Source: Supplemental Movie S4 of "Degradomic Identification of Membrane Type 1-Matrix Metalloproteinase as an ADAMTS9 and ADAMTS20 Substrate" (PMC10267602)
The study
The authors compare human retinal pigment epithelial RPE-1 cells with D12, a clonal RPE-1 line in which the secreted protease ADAMTS9 was inactivated by CRISPR-Cas9. They study proteolysis at the cell surface and how the cells contact the surface they grow on.

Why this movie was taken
It shows live D12 cells treated with siRNA against MMP14, the gene for the cell-surface protease MT1-MMP; Movie S3 is the control siRNA counterpart. Cells were on glass-bottom dishes and filming began 24 h after seeding. Imaging is label-free interference reflection microscopy (IRM; confocal, 488 nm, 40x oil): areas of cell closely attached to the glass look dark, close contacts gray, and areas further from the glass brighter. The supplement describes combined IRM and DIC; the frames supplied show one grayscale panel that looks like IRM, so whether DIC is overlaid is unsure. The methods give 1 min intervals for 2 h; the printed clock runs from 00:00:00 to 02:00:01. Scale bar 25 µm.

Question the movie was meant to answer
What do the contacts with the glass and the cell edges look like in D12 cells after MMP14 siRNA, and how do they change over 2 h?

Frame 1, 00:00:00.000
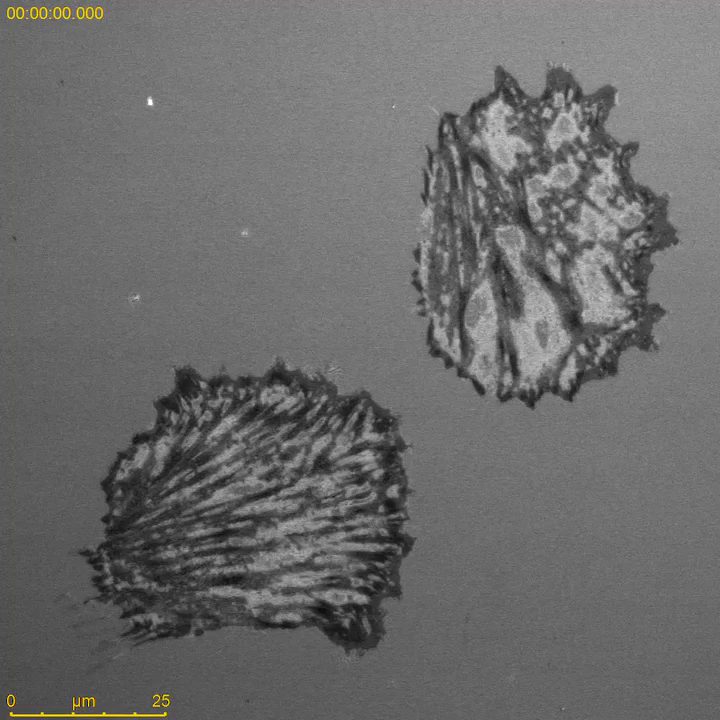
These two retinal pigment epithelial cells are holding themselves flat on glass through integrin-based adhesions, which link secreted or serum-derived matrix to contractile actin bundles. Normally, actin polymerisation pushes the edge outward, new adhesions form beneath it, and myosin tension matures some into focal adhesions while others disassemble. Surface proteases can tune this cycle by cutting matrix and receptors. These D12 cells lack ADAMTS9, and the siRNA targets MT1-MMP, a membrane-anchored protease known to cleave fibronectin and CD44; knockdown cannot be judged from this frame. The film asks how the contacts and edges behave with both proteases targeted.

Both cells are already well spread, about 40–55 µm across, and not touching. The lower cell is extensively attached: dark streaks fan across almost its whole underside and converge toward one side, probably adhesions aligned with stress fibres. Fine strands on the glass beyond that side look like retraction fibres, suggesting the edge recently withdrew there. The upper cell is more uneven, with long streaks along one flank but large bright areas elsewhere where its membrane arches off the glass. Its opposite margin carries broad, closely apposed grey lobes between concave stretches, consistent with lamellipodia, although a single frame cannot show whether they are advancing.

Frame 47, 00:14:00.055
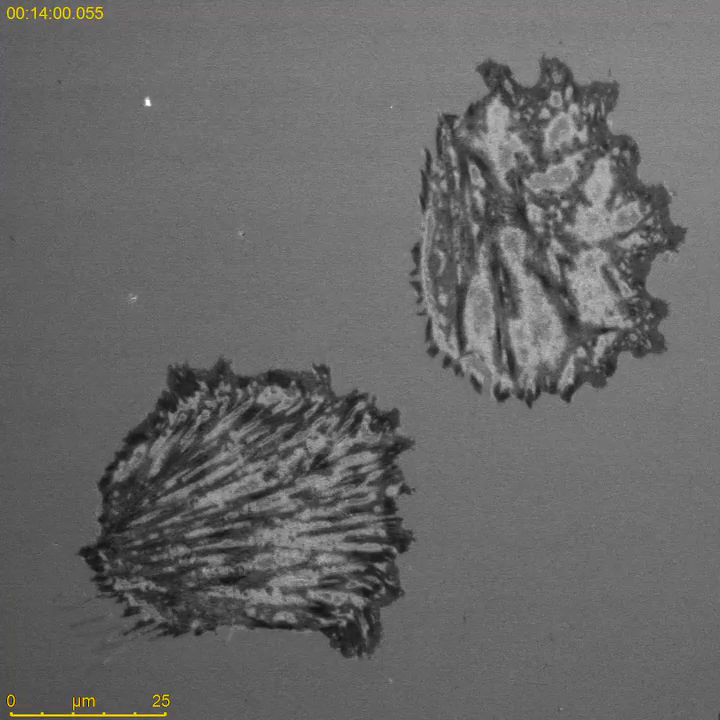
Both cells are remodelling their margins while keeping most of their mature anchorage. In the upper cell, the close-contact lobes widen and shift outward by roughly 1–2 µm, supporting the lamellipodia reading; actin polymerisation probably drives this slow advance, with concave edges persisting between lobes. Behind them, many small contacts thin out and the raised areas merge, so the membrane there is losing close apposition. The long central streaks barely move, as expected if they are tension-bearing adhesions that turn over more slowly. Along the opposite flank, a narrow strip of membrane lifts away just inside small, persistent edge contacts.

The lower cell keeps its fan of streaks and pushes out small lobes along its upper margin, while its trailing corner draws in by a few micrometres, leaving strands on the glass. That supports the retraction-fibre reading: adhesions are still releasing there. Without the control, none of this can be assigned to MT1-MMP loss.

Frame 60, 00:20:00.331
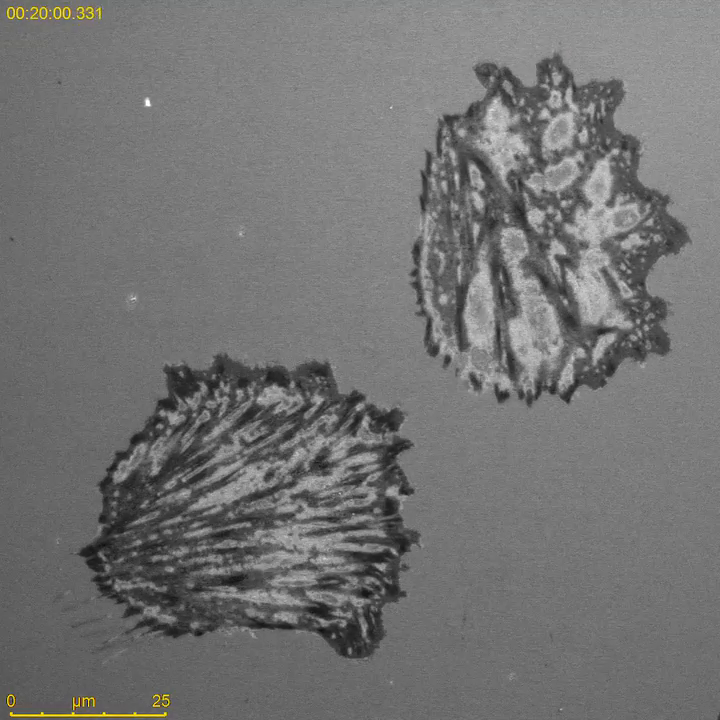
Both cells keep extending the margins that were already protruding while most older adhesions hold, so this is slow local edge remodelling rather than whole-cell migration. In the lower cell, the lobes along the upper margin broaden and partly fill the gaps between them, giving a nearly continuous close-contact band about 1–2 µm further out in places. Branched actin growth probably drives this. The fan of streaks behind it is largely unchanged, and the trailing corner, which drew in earlier, now nearly stalls with its strands still on the glass, so advance and rear release are not tightly coupled here.

The upper cell smooths part of its outer margin as membrane fills in between neighbouring lobes, but its deepest concavity persists, perhaps held by a contractile actin arc. One lobe at its upper end narrows and partly lifts, showing that protrusion is not permanent. At the lower end of its streaked flank, raised membrane reaches the edge and one small edge contact disappears by 0:20, a first local release there, probably under cortical tension. Grey centres inside the bright raised areas probably mark membrane arched still higher, through a further interference order, rather than renewed contact.

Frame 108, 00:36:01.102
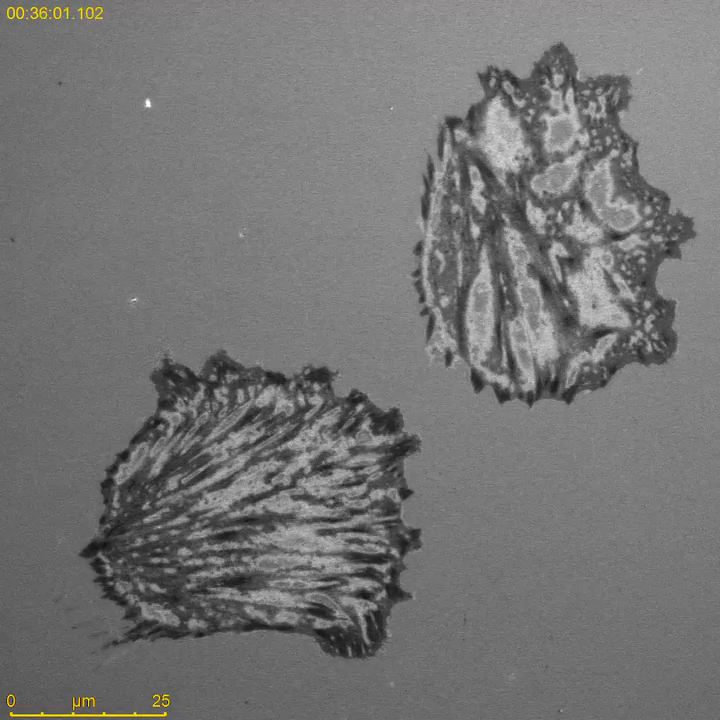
Both cells now combine advance and withdrawal within one margin, keeping their central anchorage. In the upper cell, lobes at the top and outer side push out about 1–2 µm, and the deepest notch between two of them moves out by about 1.5 µm as well. The concave edge therefore advances with its neighbours, so any contractile arc there is yielding rather than firmly pinned. At the lower corner opposite, more edge contacts let go, mostly by about 28–32 min, and the margin turns concave. Farther in, two raised pockets merge as the contact between them lets go, yet close contact strengthens just below them, so ventral membrane is both detaching and reattaching. The long streaks persist.

The lower cell's upper band breaks back into lobes with scalloped gaps; one at its left end extends about 2 µm. Its right edge sharpens into dark points, probably adhesions resisting cortical tension. The stalled trailing corner suddenly re-extends as a narrow wedge, about 6 µm along its old strands and nearly all between 22 and 24 min, then thins and shortens slightly by 36 min. In dividing cells, retraction fibres keep a memory of the earlier cell shape (PMC7614879), and they may guide this re-spreading too, so this corner is no longer behaving as a committed rear.

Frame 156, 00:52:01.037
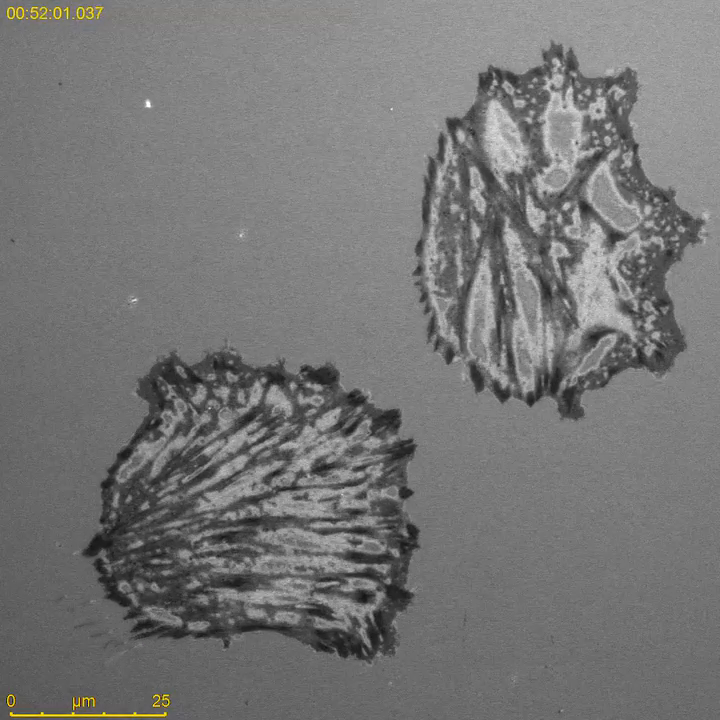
Both cells are changing local edge states quickly, which favours rapidly switching protrusion and tension over a fixed front and rear. In the upper cell, the deepest notch fills by nearly 2 µm more, almost all by 44 min, and then stalls, so a contractile arc, if one was there, was not a lasting pin. A new close-contact lobe pushes about 3 µm from the lower margin, beside strong edge adhesions, probably by local actin assembly.

Under the cell body, the contact strip above the large raised area lets go, merging it with a pocket above. Nearby, a straight dark band sharpens between two other pockets, which shrink or straighten alongside it. This is probably ventral membrane drawn to the glass along a tensed actin bundle, though IRM cannot show actin. The long streaks still hold.

The lower cell extends its upper-left lobe 2–3 µm, while its trailing corner withdraws about 4–5 µm, mostly by 44 min, undoing its re-extension. Its fan of streaks persists.

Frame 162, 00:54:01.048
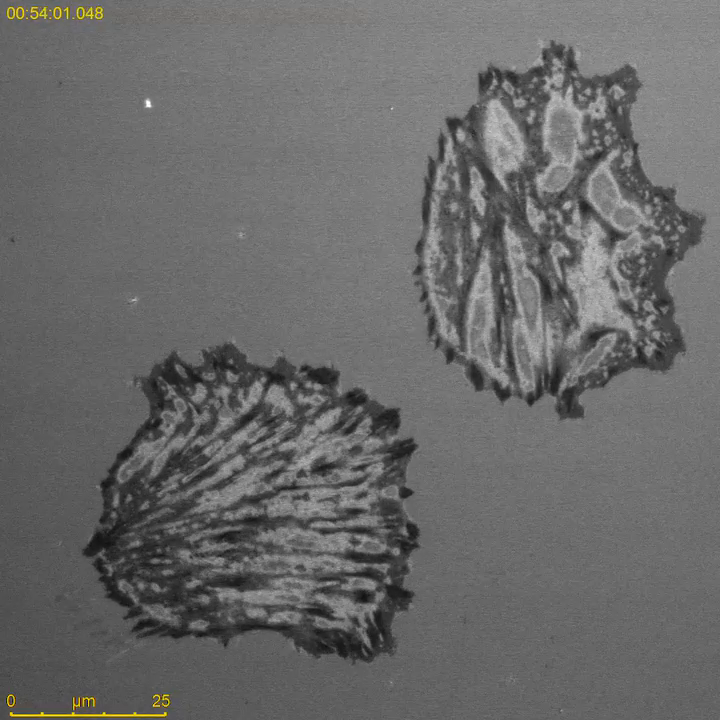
Over these two minutes the cells mainly reshape soft, lightly attached membrane, while load-bearing contacts hold: the upper cell's long streaks and the lower cell's fan barely move. That separation fits quick membrane and cortical remodelling over slower adhesion turnover.

In the upper cell, the elongated raised pocket on the outer side had one continuous grey centre and now has two, separated by a bright bridge. Its roof has probably dipped locally without touching the glass, perhaps because cortical tension or a crossing actin bundle pulls it down. The two pockets nearer the top become rounder, also suggesting a shift in local membrane height. At the outer tip, close contact now fills much of the previously bright fringe, so ruffled or raised membrane has probably settled and begun to attach.

In the lower cell, one upper lobe broadens and advances about 1 µm, while the recently extended upper-left lobe loses about 1 µm at its corner, so that gain was partly temporary.

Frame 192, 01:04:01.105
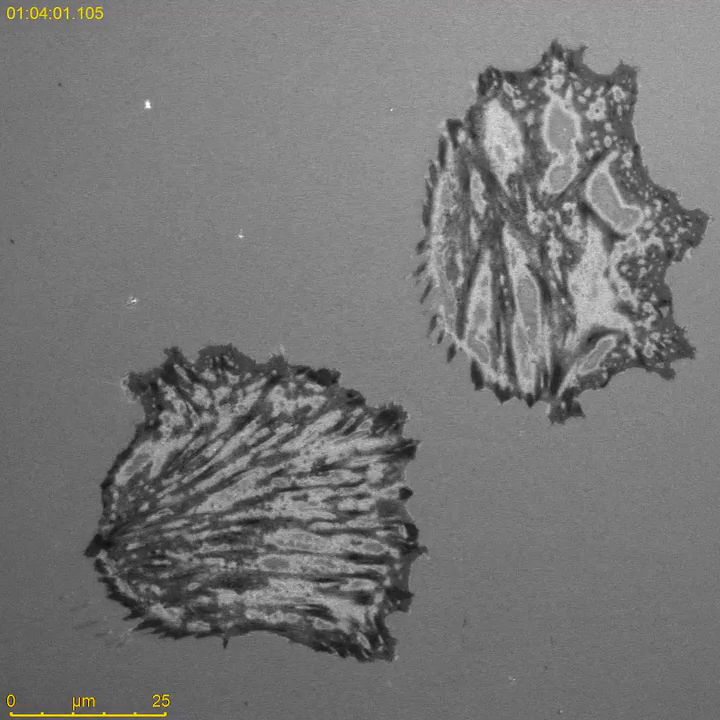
The upper cell is pulling its streaked flank inward while the small adhesions along that edge hold. These contacts barely move but become isolated dark dashes, first near the lower end by about 1:00 and then along most of the side, as the membrane between and behind them withdraws or lifts by 1–2 µm. The close-contact strip inside narrows too. Myosin tension is probably drawing in the cortex faster than integrin contacts can disassemble, leaving the membrane tethered at these points. Withdrawal had earlier been confined to this flank's lower end; now most of the side behaves like a rear, since the opposite side still advances: its lower lobe gains about 2 µm.

Beneath that advancing side, a curved raised pocket breaks up as membrane reattaches around small islets. The bridge across the elongated pocket is gone within two minutes, so its dip was a brief height fluctuation, not a lasting actin pull.

In the lower cell, the upper-left lobe resumes extension by 2–3 µm, so its earlier loss was only a pause. The fan persists.

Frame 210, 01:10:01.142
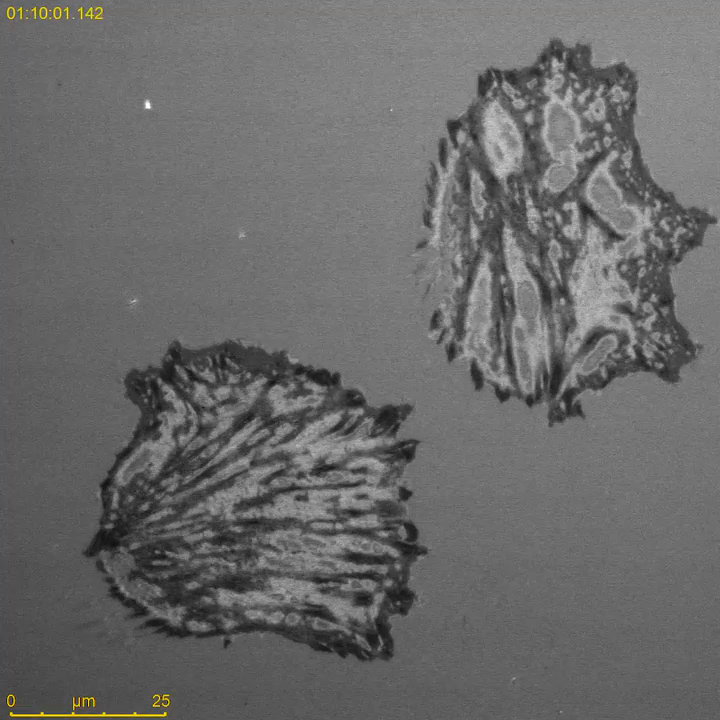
The upper cell's streaked flank now loses some of the adhesions that were holding it. Along its middle, the dark dashes hold at 1:06, fade by 1:08 and are faint strands by 1:10, while the membrane behind them draws in another 2–3 µm. Dashes above and below stay dark, so the release is local. Sustained tension has probably outlasted these integrin contacts, turning them into retraction fibres. The long inner streaks still hold.

The lower cell repeats the earlier step in this sequence: below the point where its fan converges, a strip of membrane lifts progressively just inside small edge contacts that persist. In the upper cell such lifting preceded edge withdrawal, but no release follows here yet.

The lower cell's upper lobes fuse as the gap between two of them advances about 2 µm. A bright, raised flap there at 1:08 gives way to close contact by 1:10, suggesting that membrane protrudes off the glass before settling and attaching.

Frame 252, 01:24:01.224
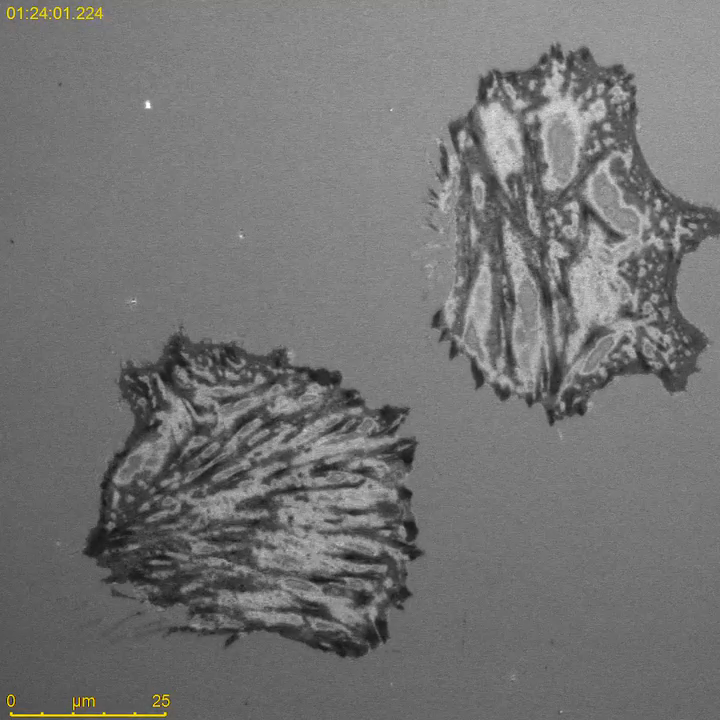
The lower cell completes the sequence its lifted corner had begun: contacts holding the corner's edge now let go, so lifting preceded release in both cells. The release travels along the edge. Just below the point where the fan converges, contacts fade and the raised strip breaks up between 1:12 and 1:16, and the next stretch of lower edge follows by about 1:22. The membrane recoils about 3–4 µm, leaving strands and one tethered dash. This stepwise collapse probably reflects load shifting onto neighbouring integrin contacts as each one fails. The convergence point itself stays dark and in place, and just below it a sheet of close contact re-spreads by 2–3 µm after 1:16, so the release is already partly reversed there. Under the fan's middle, the thin streak between two raised strips breaks and others shorten, the first partial loosening there.

The upper cell's release spreads toward its top: membrane draws in to a straighter boundary alongside its inner streaks, stranding a few adhesions outside, while the lower dashes hold. Its opposite lobes still edge outward by 1–2 µm, supporting a weak front–rear bias. Two raised pockets near its top merge early on.

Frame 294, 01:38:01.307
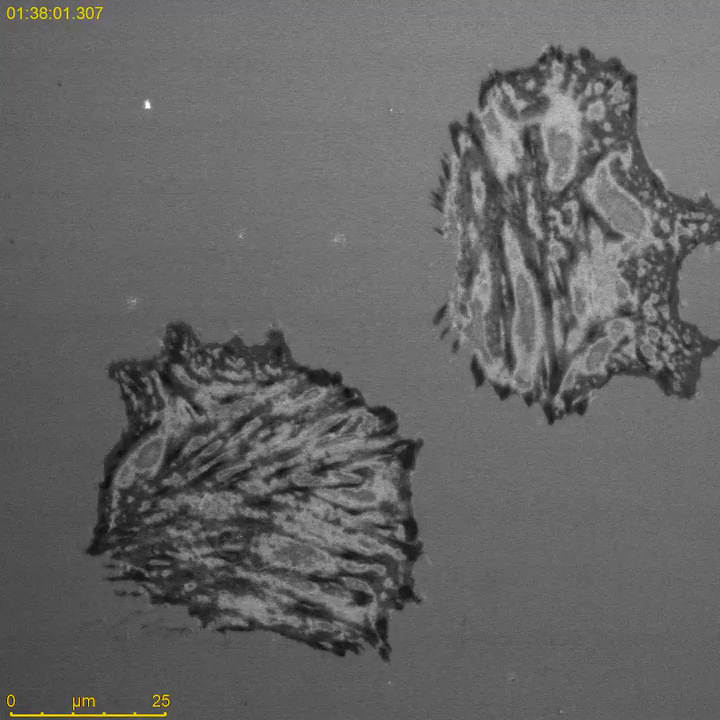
The lower cell is now letting go beneath its middle and along a further stretch of its lower edge. In the middle, fan streaks fragment and shorten; from about 1:30 the raised membrane there becomes one grey-centred pocket and widens, and a second bright patch opens nearer the convergence point. Interior integrin contacts are probably disassembling as the membrane rises between surviving bundles, although lost cortical tethering could contribute. The fan is therefore less stable than I described. At the lower edge, a raised strip widens just inside the contacts, which thin to strands between 1:26 and 1:34 as the margin draws in about 3 µm: lifting again precedes release.

Its upper margin still advances, with one lobe reaching out about 3 µm, probably by actin assembly. On the right edge, one sharp point withdraws into a rounded lobe as the lower corner draws out into a point.

In the upper cell, release spreads to the lower flank: between 1:34 and 1:38 membrane pulls in, leaving formerly broad contacts as thin, isolated dashes. Its opposite lobes extend slightly, strengthening the front–rear bias. A contact bar thickens between raised areas near its top, so attachment also continues there.

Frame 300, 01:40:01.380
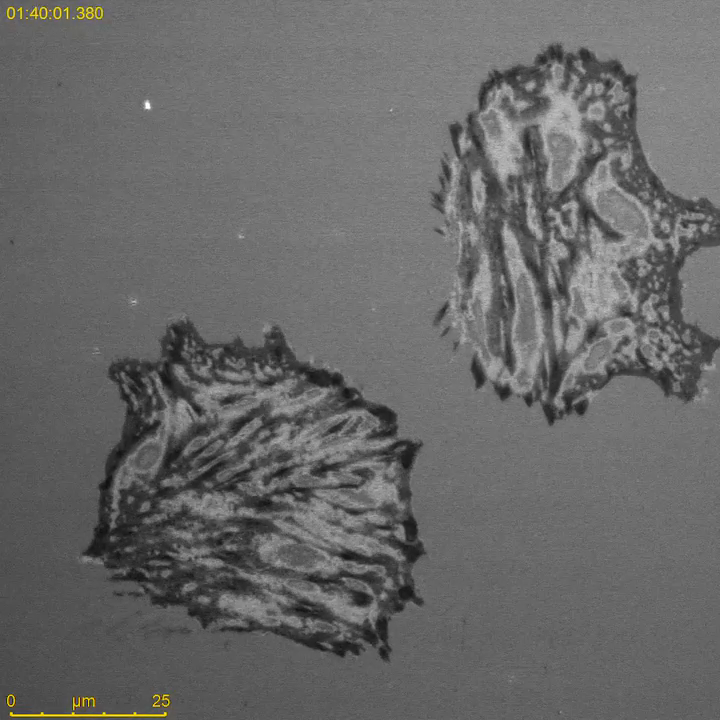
Over these two minutes the cells mostly probe at their edges, while the main adhesion pattern holds. In the lower cell, the close contact of the tallest upper lobe gains only about 0.3 µm. Bright fringes cap the upper lobes and appear beside the convergence point, with another at the upper cell's lower outer lobe. These are probably thin ruffles held off the glass; a similar flap settled at 1:10, but these have not yet attached. The left margin stays smooth and nearly still.

Beneath the lower cell, the raised pocket near the left margin loses part of its grey centre, so its membrane is probably sinking closer to the glass. The new central pocket persists with a clearer grey centre, so lifting there is not a brief fluctuation. Ventral height is therefore changing independently in different places.

In the upper cell, the dashes stranded along the lower flank thin further as the membrane behind them lifts, while those near the top of the flank barely change. Rear release therefore continues, mainly low on the flank.

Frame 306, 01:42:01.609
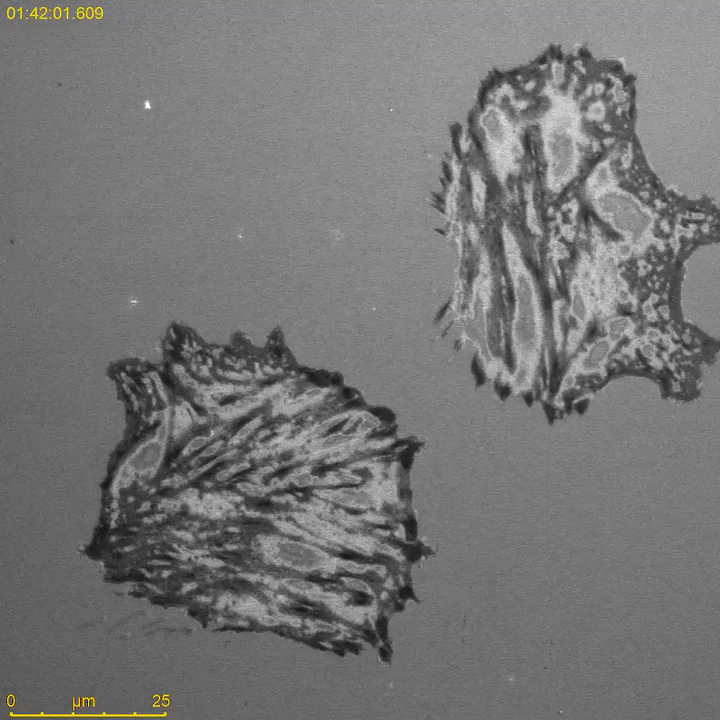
The lower cell converts some of its edge probing into attachment. The bright fringes on its upper lobes are gone, and close contact fills the gap between two of them, where a short lobe has grown by about 1 µm. Some of the lifted ruffles have probably settled, although the tallest lobe gains nothing, so its ruffle may simply have withdrawn. Membrane also fills in between strands just below the convergence point, continuing the re-spreading where the corner had let go. A right-edge point sends out fine spikes.

The left pocket's grey centre enlarges again, so the sinking I described was only a brief height fluctuation. The central pocket persists and widens slightly.

In the upper cell, lines of close contact between the raised areas near its top lengthen toward the outer margin and stay straight, which favours membrane held down along tensed actin bundles. A fringe on the lower outer lobe largely gives way to close contact. The upper flank dashes and the long streaks change little, but low on the flank two of the three dashes fade and the membrane behind them draws in by up to 2 µm, so rear release continues there.

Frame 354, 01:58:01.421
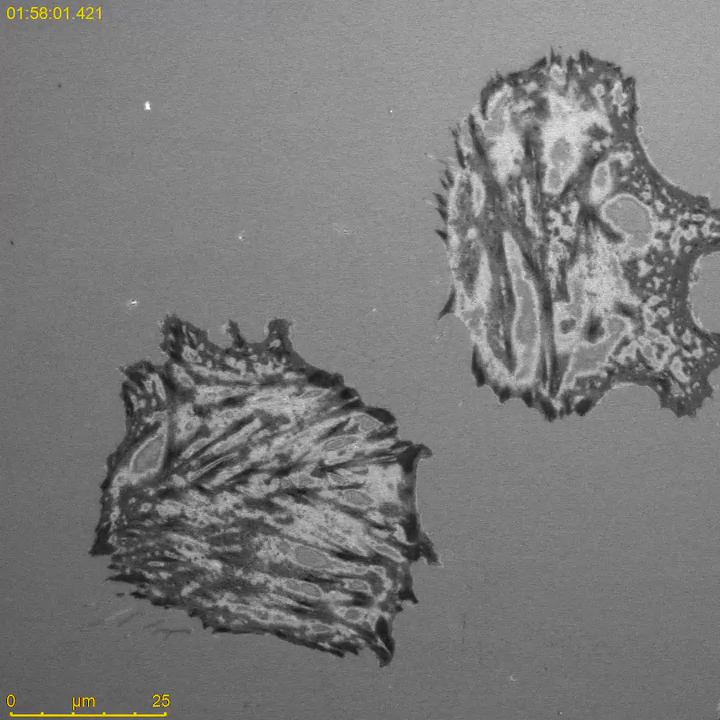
The upper cell is spreading again along part of the flank that had been withdrawing, so its rear release is locally reversible. Along the middle, membrane moves back out by about 2 µm, nearly all between 1:46 and 1:54, and patches of close contact return inside. Near the top the edge instead draws in about 1 µm more; lower down, the stray dashes are gone by about 1:48 and one pointed anchor remains. Its outer side meanwhile advances: the concave stretches fill by 1–2 µm and the lower outer lobe gains about 3 µm, probably through actin assembly. The straight contact lines near its top lose their outer parts, although the band between the raised pockets holds nearer the centre, so only its extension was short-lived. A lower raised pocket enlarges while new contact islets form beside it. The long streaks persist.

The lower cell's upper band separates into narrow, knobbed projections as their tips advance and the gaps deepen late, and its upper-left lobe withdraws about 2 µm. Its right edge bows inward between sharper points, consistent with tension between adhesions. The central pocket's grey core shrinks late at its left end, where the membrane probably sinks but stays off the glass.

